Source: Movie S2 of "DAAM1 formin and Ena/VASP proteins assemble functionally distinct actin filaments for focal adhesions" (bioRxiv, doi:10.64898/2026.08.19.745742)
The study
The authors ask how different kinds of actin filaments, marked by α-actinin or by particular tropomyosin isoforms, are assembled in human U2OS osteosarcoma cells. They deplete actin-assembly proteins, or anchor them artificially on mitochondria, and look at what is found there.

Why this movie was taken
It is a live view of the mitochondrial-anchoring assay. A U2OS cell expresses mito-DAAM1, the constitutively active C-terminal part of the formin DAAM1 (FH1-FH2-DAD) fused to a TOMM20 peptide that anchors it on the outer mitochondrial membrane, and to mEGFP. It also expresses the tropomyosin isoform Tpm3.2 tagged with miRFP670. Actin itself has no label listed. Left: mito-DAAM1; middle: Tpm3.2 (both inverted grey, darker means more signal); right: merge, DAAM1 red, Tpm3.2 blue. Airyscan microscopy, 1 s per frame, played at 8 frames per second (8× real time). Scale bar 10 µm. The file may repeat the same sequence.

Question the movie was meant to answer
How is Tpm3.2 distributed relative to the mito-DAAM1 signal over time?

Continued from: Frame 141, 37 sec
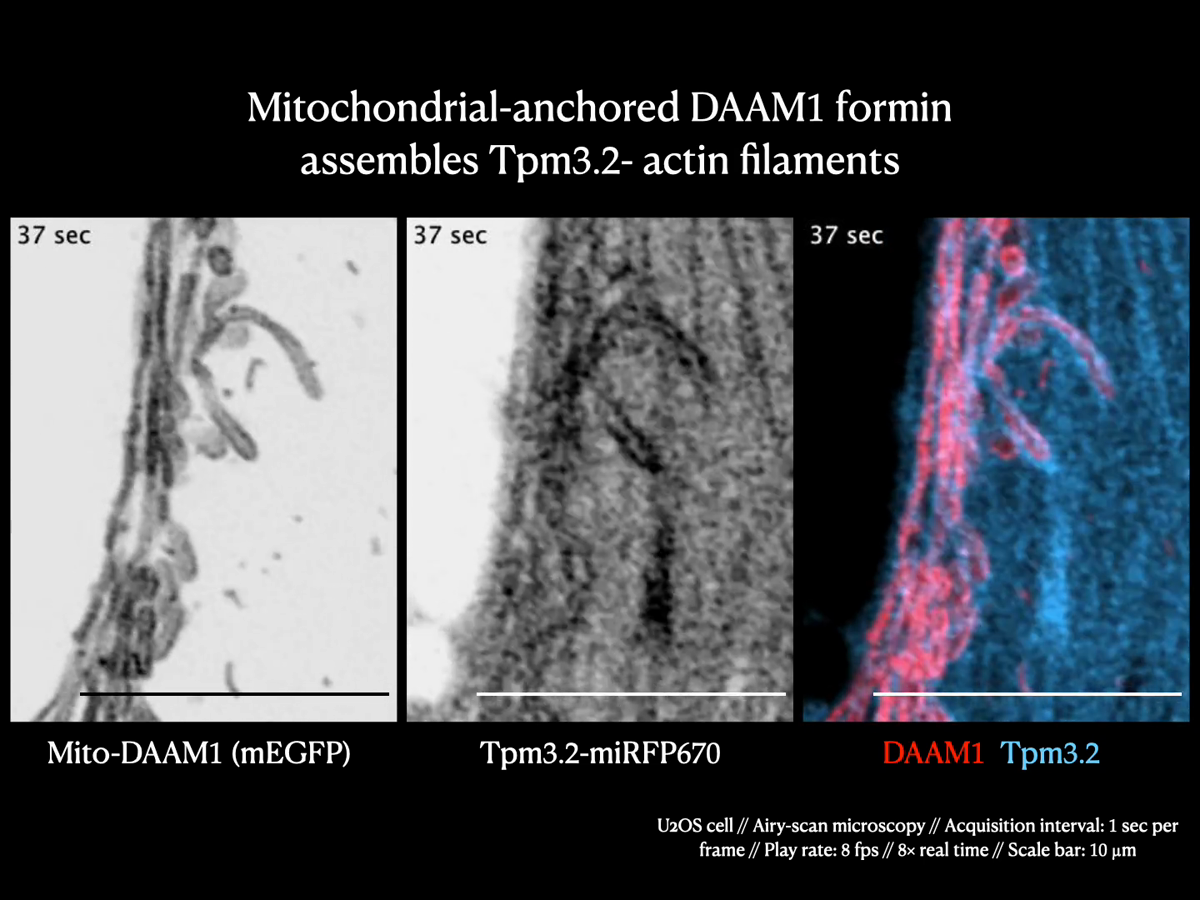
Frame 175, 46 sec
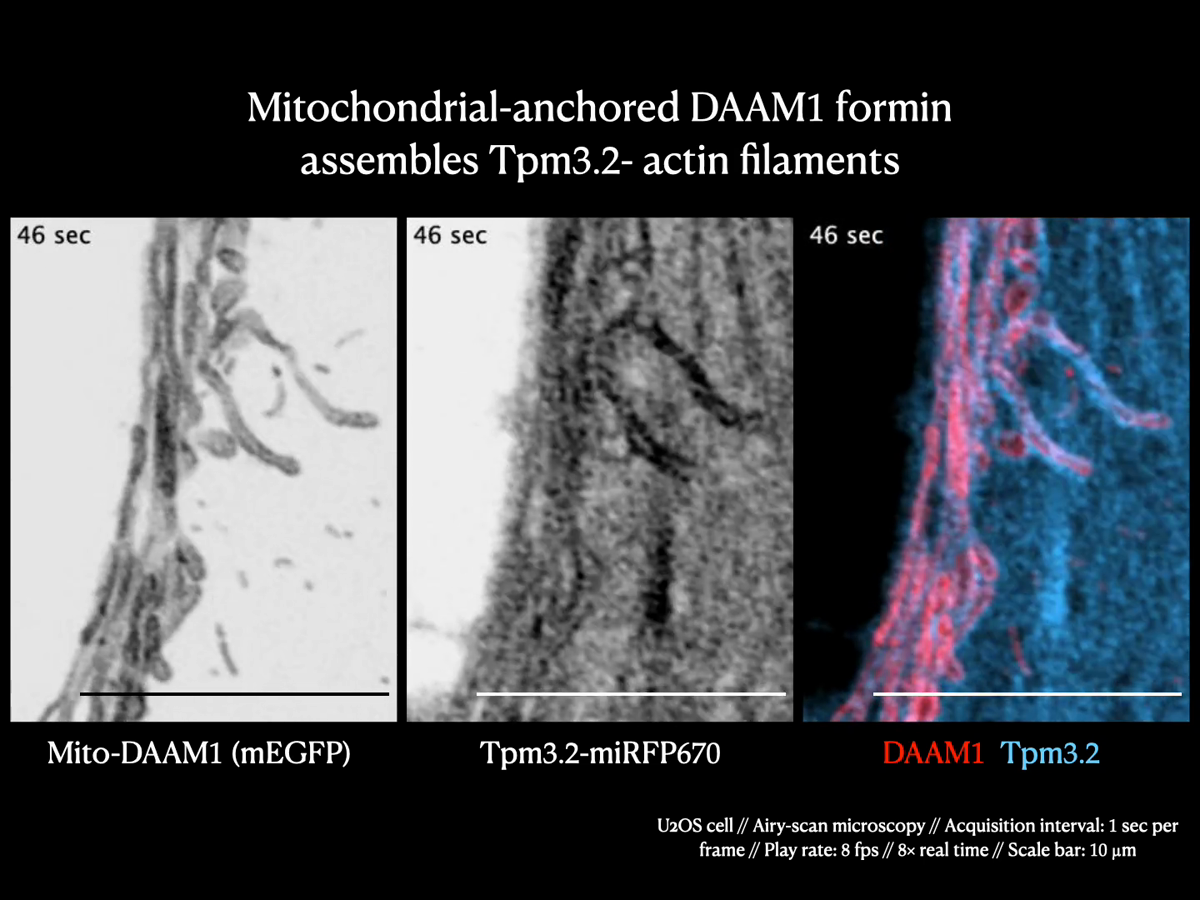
Tpm3.2-coated filaments stay with the two exposed mitochondria as these extend again, so the earlier stop was only a pause. The arched one moves slowly at first, then its tip advances faster after 43 s, ending about 2 µm deeper in the cell with its last stretch bent sideways. Tpm3.2 is weak on the newly extended end at 44 s but lines both its sides by 46 s, and is strongest along the thinned middle of the limb; actin might be squeezing the tubule there, but the two coated sides may simply merge where it narrows.

On the slender neighbour, the flanking Tpm3.2 lines look fainter around 39–41 s, are distinct again by 42–43 s and persist to 46 s while the tip advances more than 1 µm. Mito-DAAM1 shows no matching loss, which suggests modest filament or tropomyosin turnover, or a focus shift. The tip passes over the interior streak, which stays put, so a firm link between them now looks less likely.

By 44–46 s Tpm3.2 also runs as lines along packed mitochondria in the upper band, so coating is not confined to exposed ones. A weak contour reappears on the lower group from 43 s, so its earlier fading was not a lasting loss.

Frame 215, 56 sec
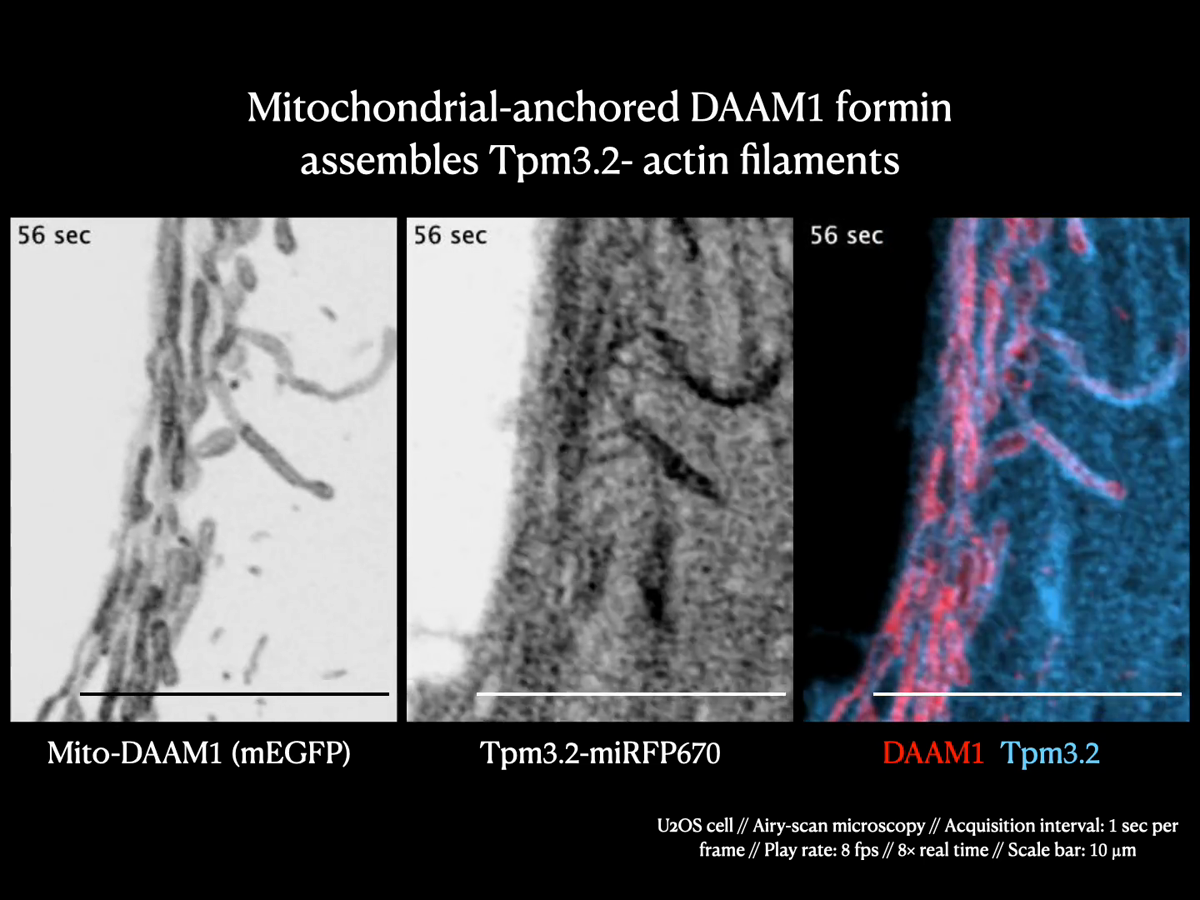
Tpm3.2-coated filaments stay on the arched mitochondrion through its largest reshaping so far. Its tip runs on quickly until about 50 s, turns, and leaves the view, so the limb becomes a broad U. Tpm3.2 follows the U, strongest at its lowest part and slightly toward the outer side. Filaments loading or pulling on one side could produce such a bend, but a moving organelle imaged in two channels could also look offset. Coverage near the arch weakens as the mitochondrion thins there.

The slender neighbour straightens and its tip advances more than 1 µm, most of it between 53 and 55 s. Its Tpm3.2 shrinks toward mid-shaft around 49–50 s, leaving the tip bare, is back as flanking lines by 51–53 s, and follows the fast advance closely before becoming dense by 56 s. DAAM1 persists, which fits turnover or focus shifts.

The rounded mitochondrion lengthens, and faint paired Tpm3.2 lines flank it by 56 s, so its earlier lack of coating was probably temporary. The lower group also projects inward again with a patchy Tpm3.2 streak. The interior streak stays put but begins to weaken from about 50 s, independently of the mitochondrial coats.

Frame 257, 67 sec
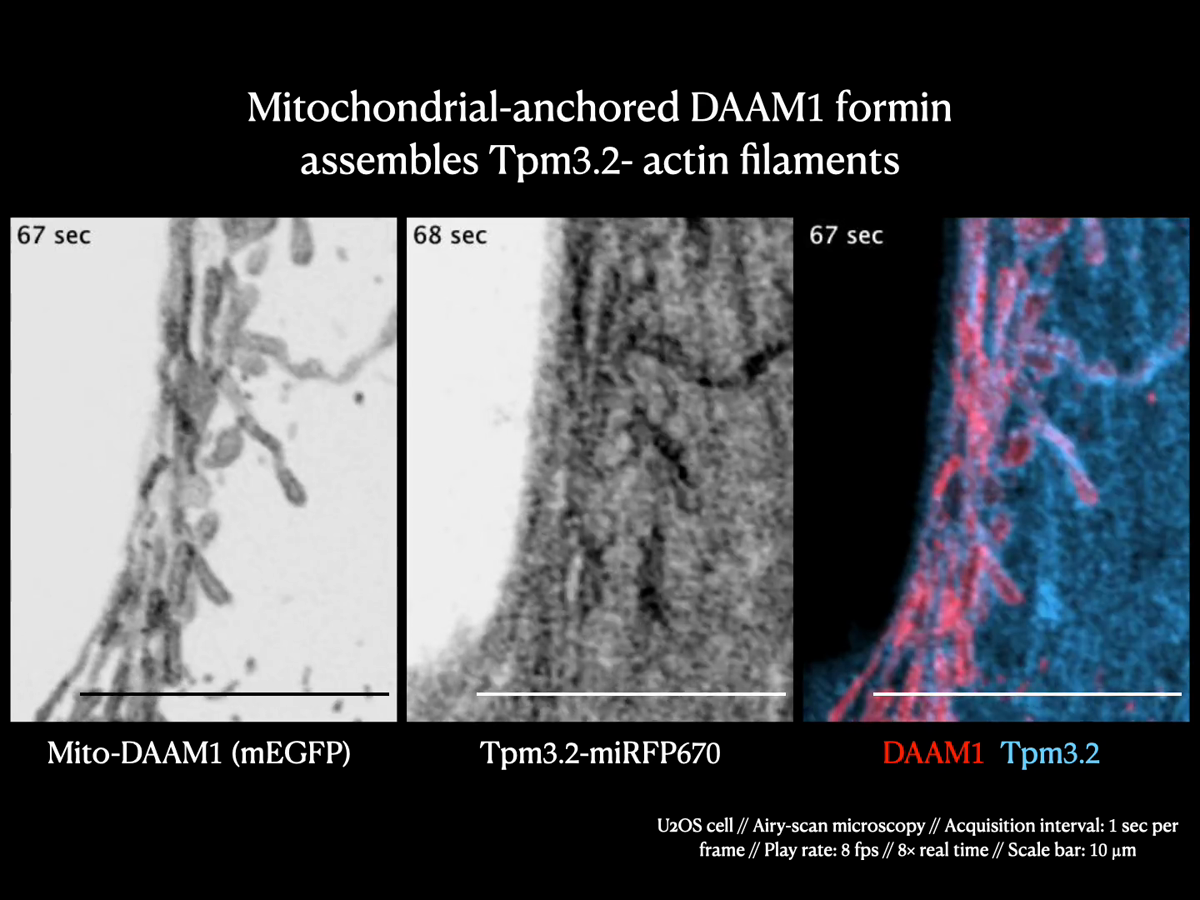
Tpm3.2-coated filaments stay on both exposed mitochondria while these reshape, so the coating does not depend on the tip advancing. The arched mitochondrion's U flattens into a shallower bend, and Tpm3.2 follows it. From 59 to 64 s, paired lines flank its thicker part near the band, while the thinner stretch shows one dense line.

The slender neighbour's tip swings about 1.2 µm back toward the band and swells into a knob from about 62–64 s. By 67 s, Tpm3.2 is strongest on the narrow shaft and faint around the knob, although both carry DAAM1. Filaments might be squeezing the shaft, but swelling could instead have displaced or diluted them, or two coated sides may merge where it is thin.

The rounded mitochondrion loses its faint flanking lines by 59 s, so that coating was brief at best. In the lower group, Tpm3.2 forms strong lines along the inner flank from 57–62 s, its clearest signal there so far, so that group can acquire the coat too. Yet a mitochondrion swinging out obliquely from about 64 s has no clear outline, which weakens my idea that exposure alone allows coating.

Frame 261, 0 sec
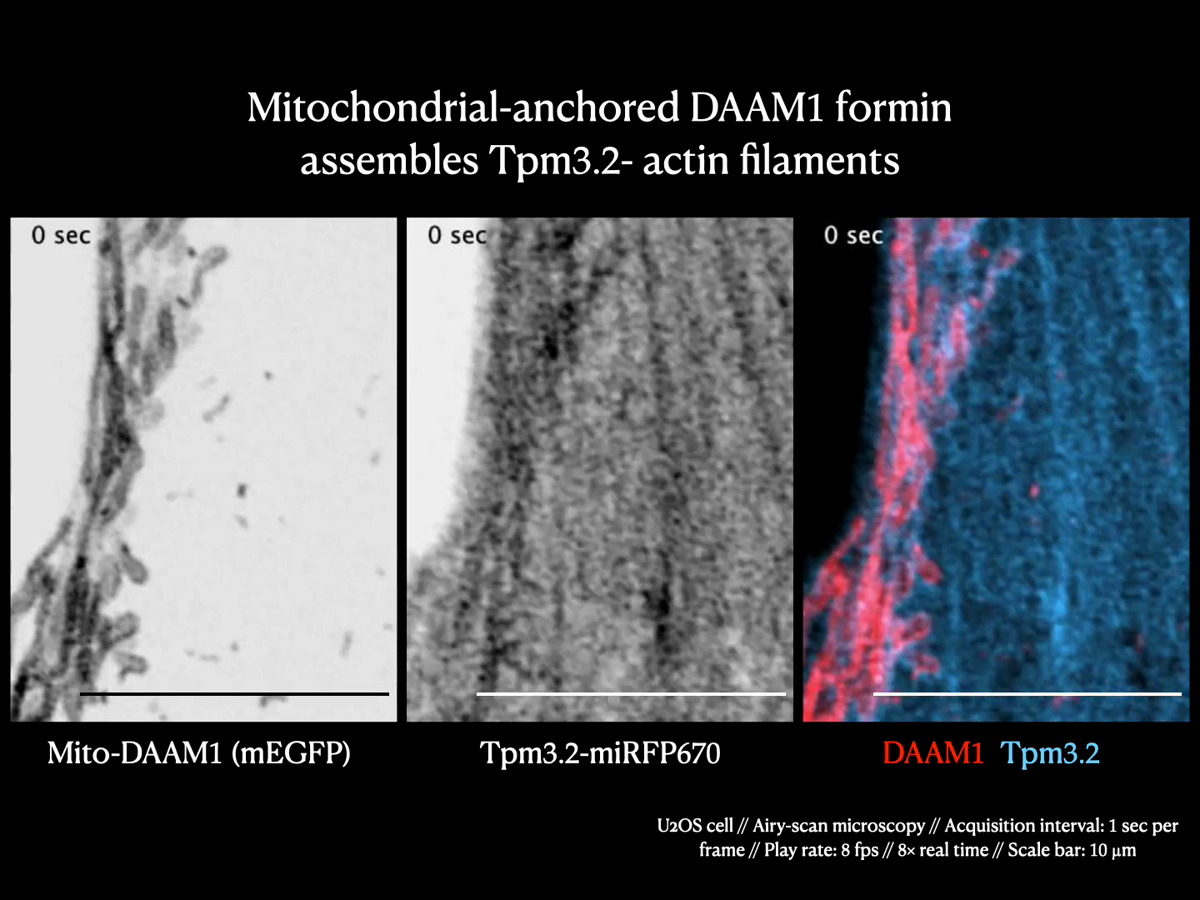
The recording ends at 68 s, with little net change on the two coated mitochondria in the last second, and then restarts, so the jump to 0 s is a replay and not a loss of filaments.

Comparing the two ends shows the net result. At 0 s, Tpm3.2 lies mainly in patches and stress-fibre-like bundles. By 68 s it follows two mitochondria projecting about 5 µm or more from the band, and it also runs as lines along packed mitochondria in the upper band, where at the start Tpm3.2 and DAAM1 hardly coincided. In the lower group, equally rich in DAAM1, its lines stay patchy. Anchored DAAM1 thus seems to support Tpm3.2-coated filaments, but its presence is not sufficient, and without labelled actin or an inactive-formin control, captured filaments cannot be excluded.

The whole visible cell edge and its mitochondrial band have moved about 2 µm inward, while the interior streak has shifted only about 0.4 µm, the opposite way. This suggests edge retraction, probably actomyosin-driven, rather than whole-cell drift. Some inward mitochondrial movement may therefore be passive carriage, although the projections lengthened beyond that. The interior streak is also weaker and shorter than at mid-recording.

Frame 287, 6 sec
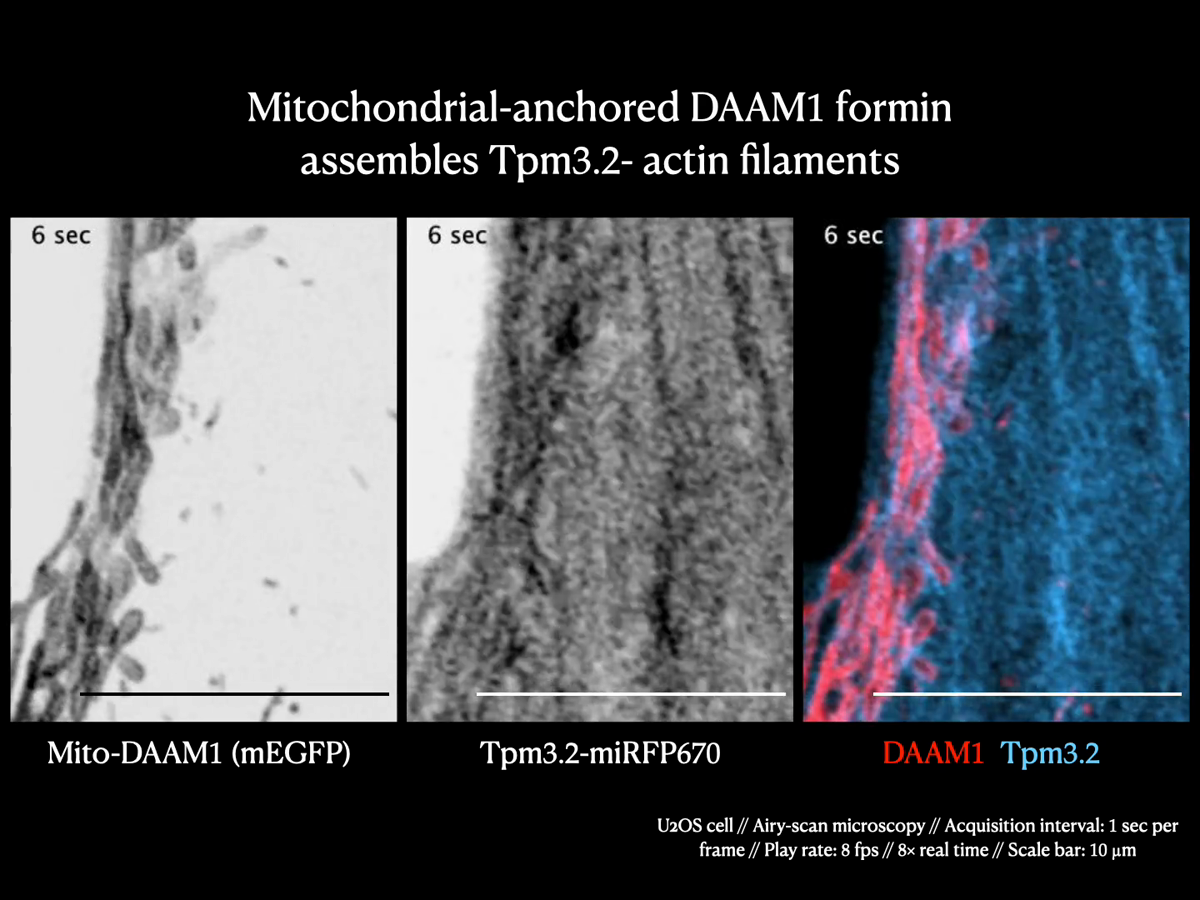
This is a replay of the first seconds, so it adds no independent evidence, but a second look refines the early events. The mitochondrion that later hooks over near the top already reaches about 1 µm deeper into the cell by 6 s, yet no distinct Tpm3.2 line follows it. Its early extension therefore probably does not need a visible Tpm3.2 coat, although its faint DAAM1 outline suggests it is partly out of focus.

The upper Tpm3.2 patch condenses while the interior streak and a distant stress-fibre-like bundle also sharpen, and diffuse Tpm3.2 rises slightly. This favours a focus change, at least in part, over local myosin-driven gathering.

The cell edge and upper mitochondrial band shift inward by a few tenths of a micrometre, so edge retraction is already under way.

In the lower group, a short, weak Tpm3.2 streak already lies beside a mitochondrion projecting obliquely at 6 s; chance overlap remains possible.

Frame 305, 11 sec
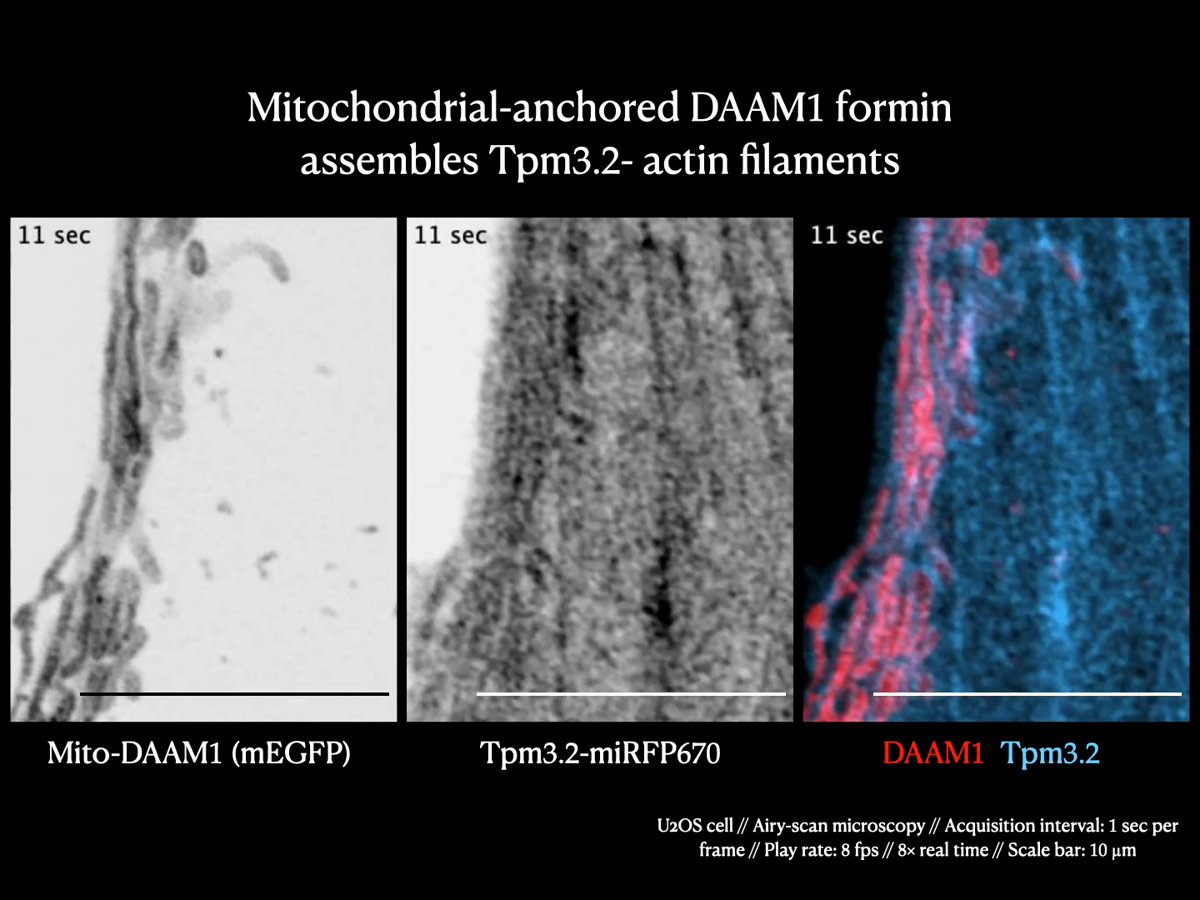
These seconds are a replay, so they add no independent evidence, but they clarify the order of events. The mitochondrion near the top has already curled into a hook by about 8 s, while a distinct Tpm3.2 arc along it becomes recognisable only from 9 s. By 11 s it is still patchy, mainly along the bend. Tpm3.2-coated filaments therefore probably did not start the bend, contrary to my earlier suggestion, although uncoated actin or coating too weak to detect could have acted first.

The Tpm3.2 patch beside the upper mitochondria narrows into a streak between 8 and 11 s. Both channels dim across the band over these seconds, as a slow focus or intensity change would cause, but relative to nearby cytoplasm the patch keeps its Tpm3.2 and the interior streak stays compact. Realignment of a lasting filament network fits better than disassembly.

In the lower group, two blunt mitochondrial ends draw back against the packed band, while the oblique one above them remains extended beside a weak Tpm3.2 streak.

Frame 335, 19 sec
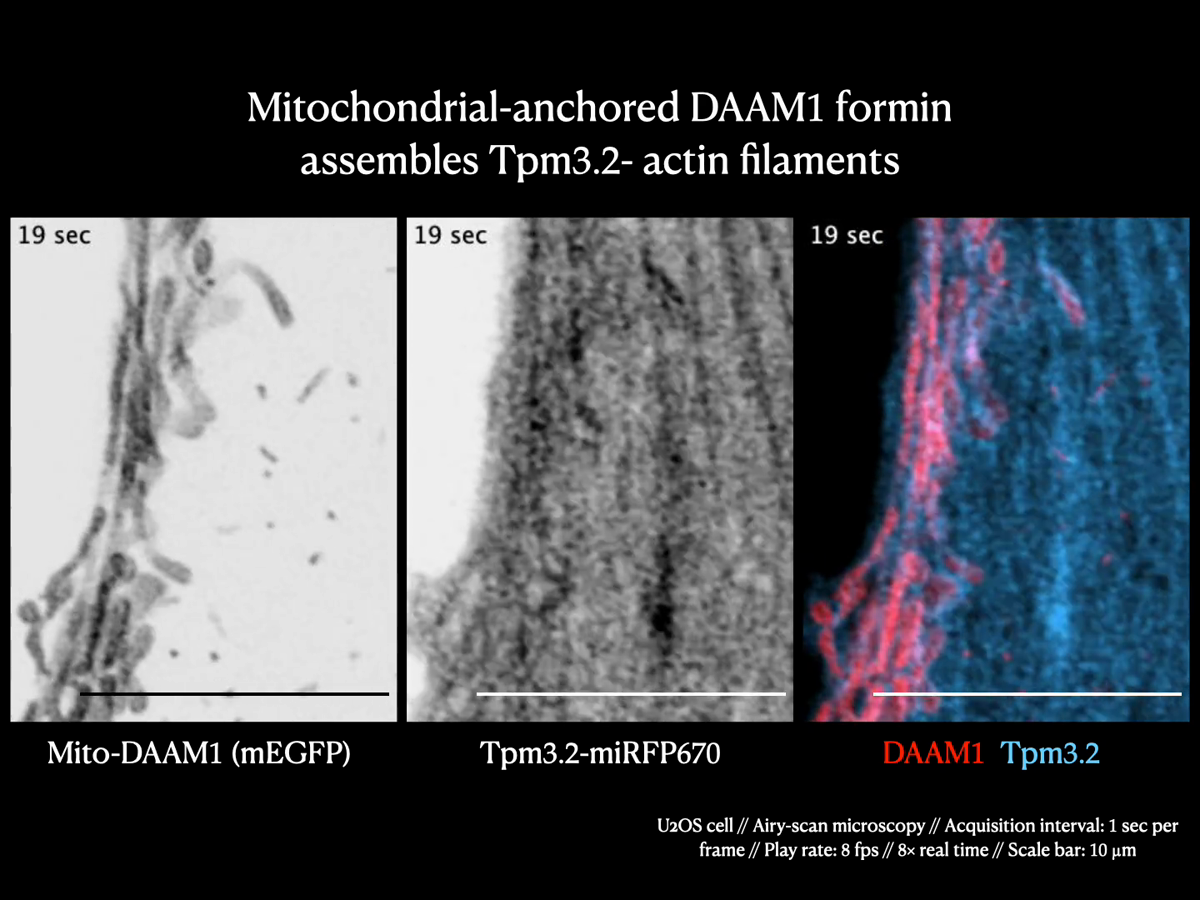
These replayed seconds show Tpm3.2-coated filaments filling in along the hooked mitochondrion, then redistributing. Tpm3.2 traces the crown by 13 s and reaches strongly down the free limb from about 16 s. Signal in both channels jumps by roughly 10–15% across much of the view between 12 and 13 s, while the arch's mean contrast with neighbouring cytoplasm barely changes. The apparently sudden arc at 13 s is therefore largely an imaging change and says nothing about how fast filaments grow. The strengthening around 16 s comes without such a jump, so filament assembly, tropomyosin loading or the limb settling into focus remain possible.

By 19 s, Tpm3.2 weakens over the crown and remains along the upper part of the straightened free limb. The last 0.5–1 µm of the DAAM1-rich tip stays weakly marked throughout, although the tip creeps only about 0.6 µm in 6 s, so uneven retention, rather than fast movement, may leave it bare.

The upper Tpm3.2 patch sends out an oblique spur around 15 s along the hazy DAAM1 signal, then shrinks; it may partly coat an out-of-focus mitochondrion. Below, an oblique mitochondrion extends further inward by 18–19 s with a partial Tpm3.2 outline.

